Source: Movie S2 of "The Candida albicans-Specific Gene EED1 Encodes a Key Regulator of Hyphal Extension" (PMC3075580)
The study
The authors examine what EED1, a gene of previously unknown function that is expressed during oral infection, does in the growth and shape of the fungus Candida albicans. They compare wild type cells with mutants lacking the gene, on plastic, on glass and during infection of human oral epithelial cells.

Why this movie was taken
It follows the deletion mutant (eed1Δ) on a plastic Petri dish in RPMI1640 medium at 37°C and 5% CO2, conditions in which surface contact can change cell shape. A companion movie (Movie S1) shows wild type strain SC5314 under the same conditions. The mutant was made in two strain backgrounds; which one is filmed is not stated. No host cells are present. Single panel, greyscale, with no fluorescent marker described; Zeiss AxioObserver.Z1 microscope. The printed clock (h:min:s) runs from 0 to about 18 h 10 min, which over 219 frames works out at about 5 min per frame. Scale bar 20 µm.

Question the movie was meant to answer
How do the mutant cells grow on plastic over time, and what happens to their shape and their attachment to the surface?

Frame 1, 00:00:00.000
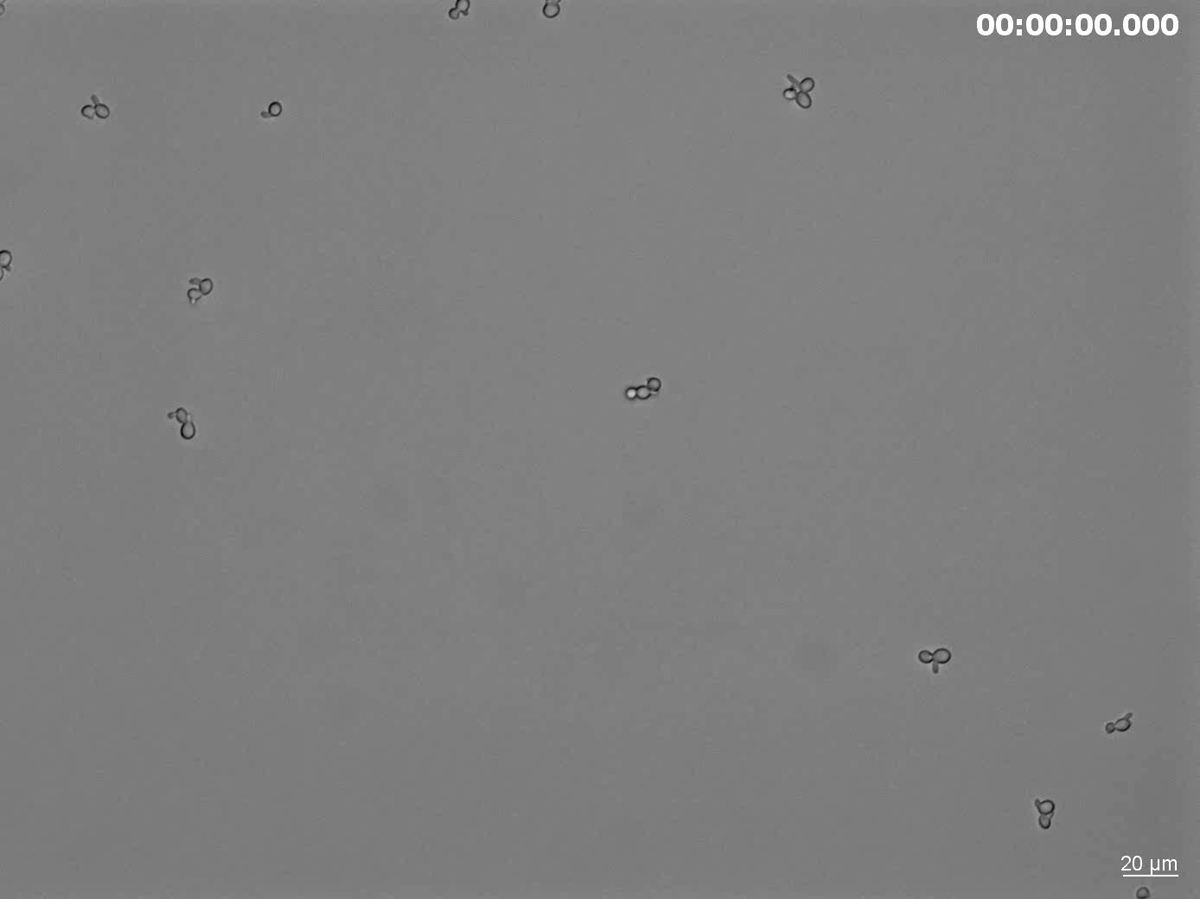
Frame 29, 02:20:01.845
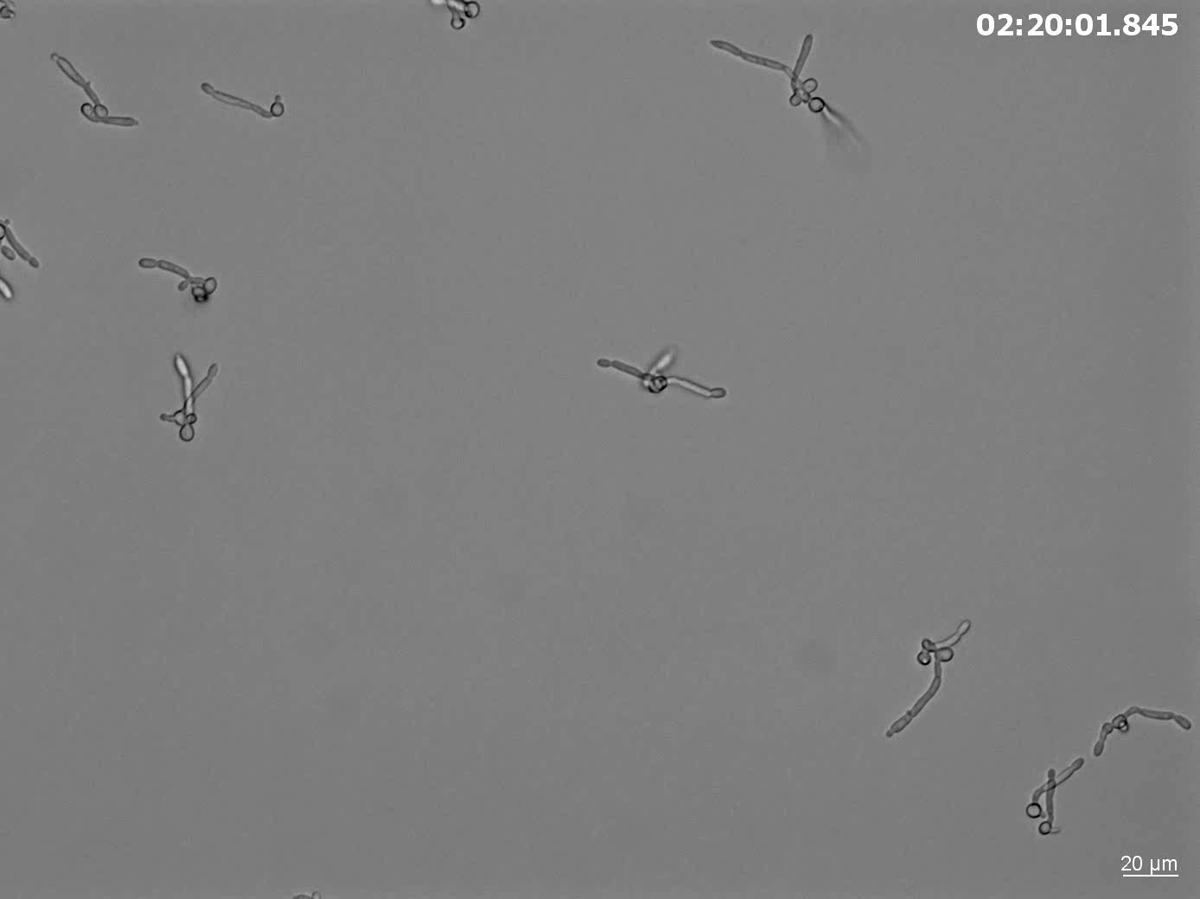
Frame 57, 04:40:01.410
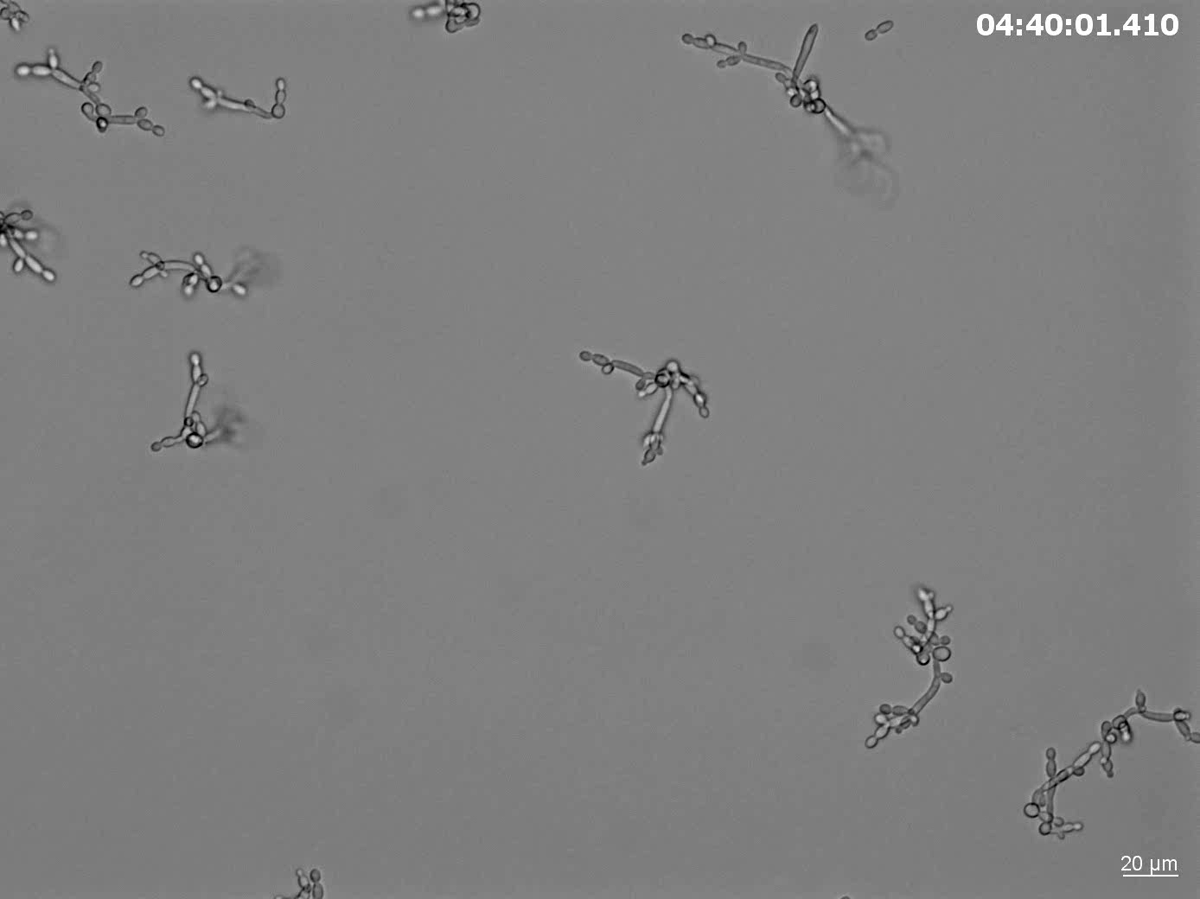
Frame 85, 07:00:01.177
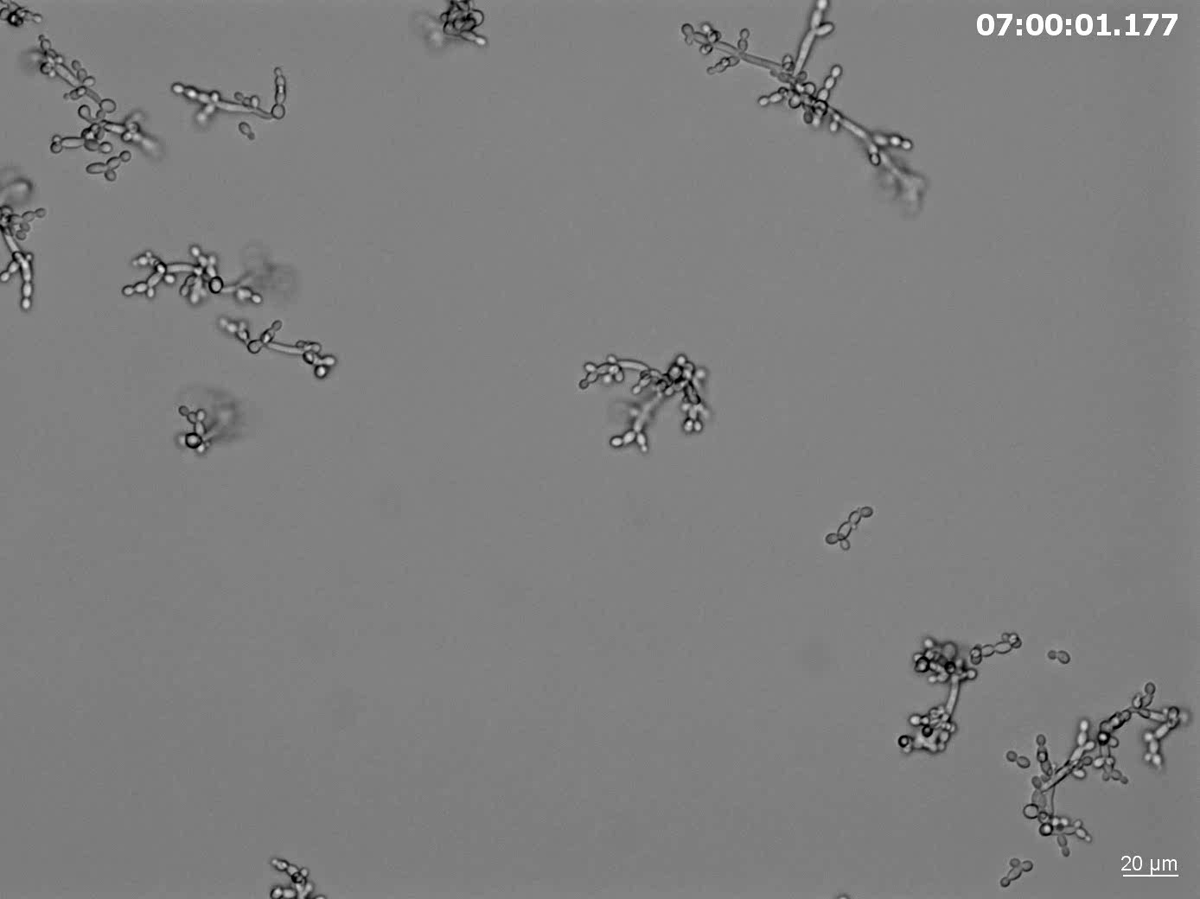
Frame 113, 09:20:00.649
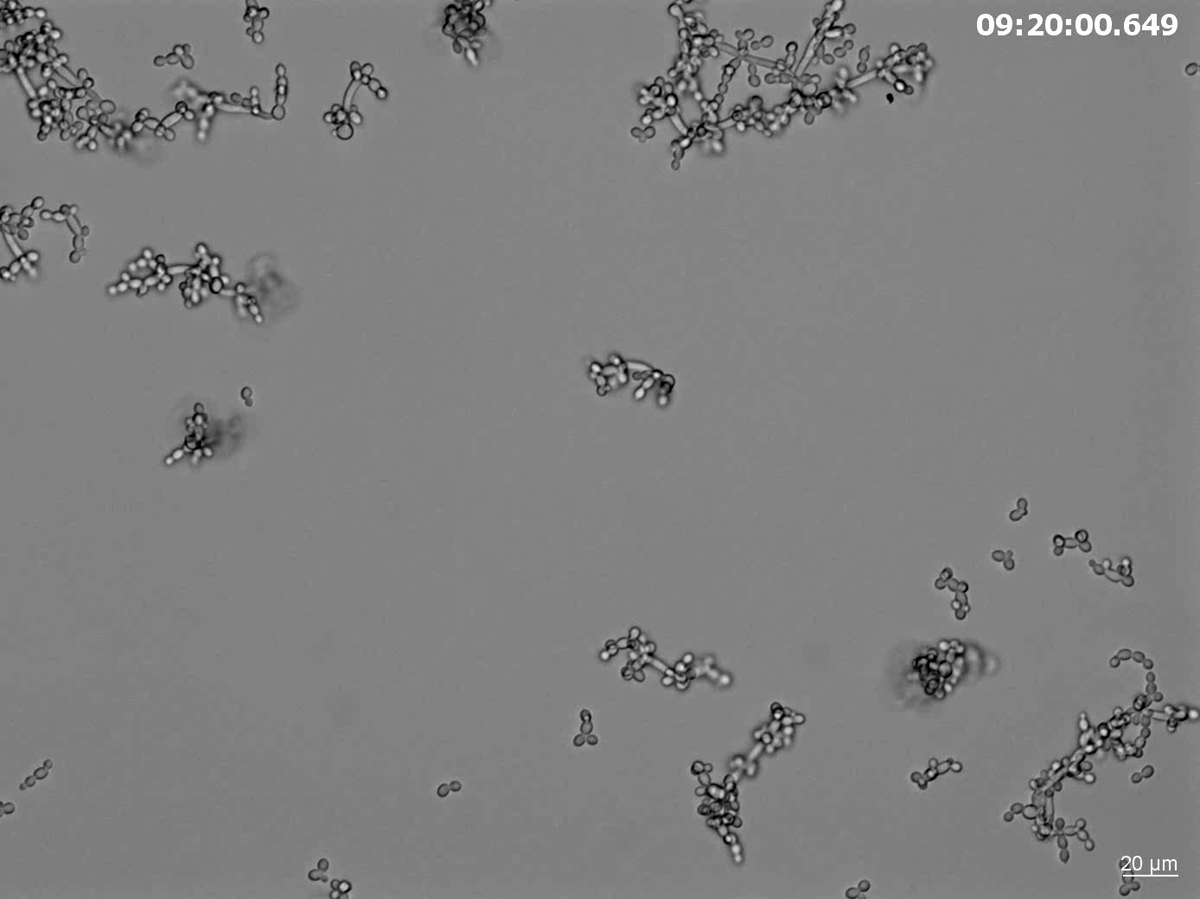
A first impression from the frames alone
Spatially separate filaments give up tube growth within about the same hour, whatever their length or tilt. Tip swellings appear from about 1 h 35 min and side buds from about 2 h 20 min, and by 3 h 35 min nearly every cluster in view carries buds. The tubes then differ clearly in length, some lie flat on the plastic and others tilt out of focus, and the cells are sparse. Such loose synchrony suggests a timer counted from induction or from cell cycles (for example, Nrg1 repression returning on schedule without Ume6), more than a trigger set by tube length, local crowding or loss of contact with the plastic. The timer is inference; the frames show only the timing. A shared change in the medium would also synchronise cells.

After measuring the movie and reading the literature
Later-born mutant filaments switch to budding later
In one film of a Candida mutant that cannot sustain filaments, 17 of 18 scored filaments began budding from the tip within about 65 minutes of each other, and later-born ones tended to do so later, so part of the apparent synchrony reflects cells that started together.

What cannot be shown comes first. No nuclear, septum, Nrg1 or Ume6 signal is filmed, there is no staggered induction, no second mutant movie and no blinded scoring. Cell cycle, timer and medium are therefore inferences from shape and time in one field.

Candida albicans cells lacking EED1 make germ tubes but cannot keep them. The first reader saw separate filaments give up tube growth within about an hour and suggested a timer.

The loose synchrony is there. Of 18 tubes scored in 10 clusters, 17 make a first sharp tip neck between frames 17 and 30, about 1 h 20 to 2 h 25 on the clock. The field does not drift. One of 18 stalls and necks only at frame 58-59. Three paused outgrowths were not scored.

The tubes are not simultaneous. Ten tubes born by frame 2.5 neck at frame 20.6 on average, seven born at frame 5 or later at 26.1; the slope on birth is 0.55 (0.38-0.72, n=17). Eight of eight sibling pairs are in birth order, six beyond scoring error. An automatic stall time in nine tubes gives slope 1.10.

The same data speak against a pure own-age timer. In seven of eight pairs the neck delay is shorter than the birth gap. Age at neck runs from 13.5 to 29 frames, and its SD (3.8) is hardly below that of clock time (4.1). Birth explains about half of the variance. By eye, continuously growing tubes last start near frame 14 and buds begin about frame 19, which suggests a shared component. I therefore favour a mixture: a field-wide loss expressed at each tube's own next budding event, about 45% likely. Length is not firmly excluded (n=9); tilt was judged by eye.

Wild type did not neck in the frames viewed up to frame 60, without a per-tube count. A mutant-specific response to farnesol remains possible.

The source reports reversion after 3 h, budding at septa and a semisynchronised inoculum, which explains much of the coincidence; I found no per-tube timing there. A timed window for hyphal maintenance, cell-cycle control of Ume6 and cell-cycle re-entry in lateral yeast formation are in print. What is left as new is the birth-order trend in 17 tubes: a modest new case of a known kind.

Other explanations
1. Own-age or own-cycle timer alone (about 20%). For: automatic slope 1.10. Against: hand slope 0.38-0.72 and the age spread above.
2. Shared medium change or timer from plating, acting alone on all tubes at once (about 20%; the two cannot be separated here). For: clock spread is as tight as age spread over all 17 tubes; by eye, continuously growing tubes last start near frame 14 and buds first appear about frame 19 (not systematically counted; paused F2, D3, G3 excepted); a review cites a farnesol-Eed1 link. Against: birth-order trend in 8 of 8 sibling pairs, up to 9.5 frames apart; H2 escapes until frame 58-59. Wild type not necking at higher density does not exclude a mutant-specific sensitivity.
3. Length trigger (about 10%). Length at stall varies 1.7-fold (13.7-23.3 um, n=9), but length and age are confounded and CV 0.19 against 0.13 is too small a sample to decide.
4. Loss of contact with plastic (under 5%). Flat tubes neck in the same window by eye; tilt not quantified.
5. Drift, focus or duplicate-frame artefact (under 1%). Observer bias in birth and neck scores is a separate, uncontrolled risk; random jitter leaves the slope at 0.42-0.64.

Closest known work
Nearest: PMC3075580 (opened): same mutant, same movie, reversion to yeast and budding at septa at population level, semisynchronised cells. Left as new: only the per-tube spread and its birth-order trend in 17 tubes.
PMC3139633 (opened, passages): hyphal maintenance must be set up in a time window of low Nrg1; additions after 2 h fail. Bulk, wild type and other mutants; no eed1 single-tube times in the passages read.
PMC5343172 (opened, passages): ume6 mutants form germ tubes only transiently; Ume6 is controlled by Cdc28 with Cln3 or Hgc1. A cycle link, no eed1 timing found.
PMC8139900 (opened, passages): lateral yeast emerge from wild type hyphae when G1-arrested subapical cells re-enter the cycle. Later stage, other strains.
PMC11036811 (opened, passages): hyphal programme wanes over hours in vitro in bulk.
PMC8222383 (opened, passages): eed1 mutant has germ tubes by 1-2 h and yeast growth by 6 h; cites Polke 2017 on hyphal maintenance and quorum sensing, which my searches did not bring up and I did not open.
PMC6463138 (opened, passages): review citing Polke 2017 for farnesol acting via Eed1 by an unknown mechanism.

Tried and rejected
Five of 14 kymographs (D2, F2, G2, H2, I1) were not used in the automatic regression: tilt or movement (D2, I1), a pause (F2), crossing of another tube (G2), a stall without a neck (H2). E2 broke after frame 34 and H1 had threshold gaps. D1, I3, K1, K2 and A1 were scored by eye only. Paused outgrowths F2, D3 and G3 are outside the 18 because birth and growth start are ambiguous; they fit no fixed age timer. H2 is outside the main fit; including it makes the slope 0.78, a value driven by one point. B, H1 and some birth scores were revised after a closer look and refitted; the slope for all tubes stayed at 0.55. The pair, crowding and jitter results in a check use the earlier scores; B and H1 are in no pair. Crowding showed no trend. Object counts are threshold-based and merge touching cells. My first draft titled this 'own clocks'; the slope below 1 and the equal spreads do not support that strength.

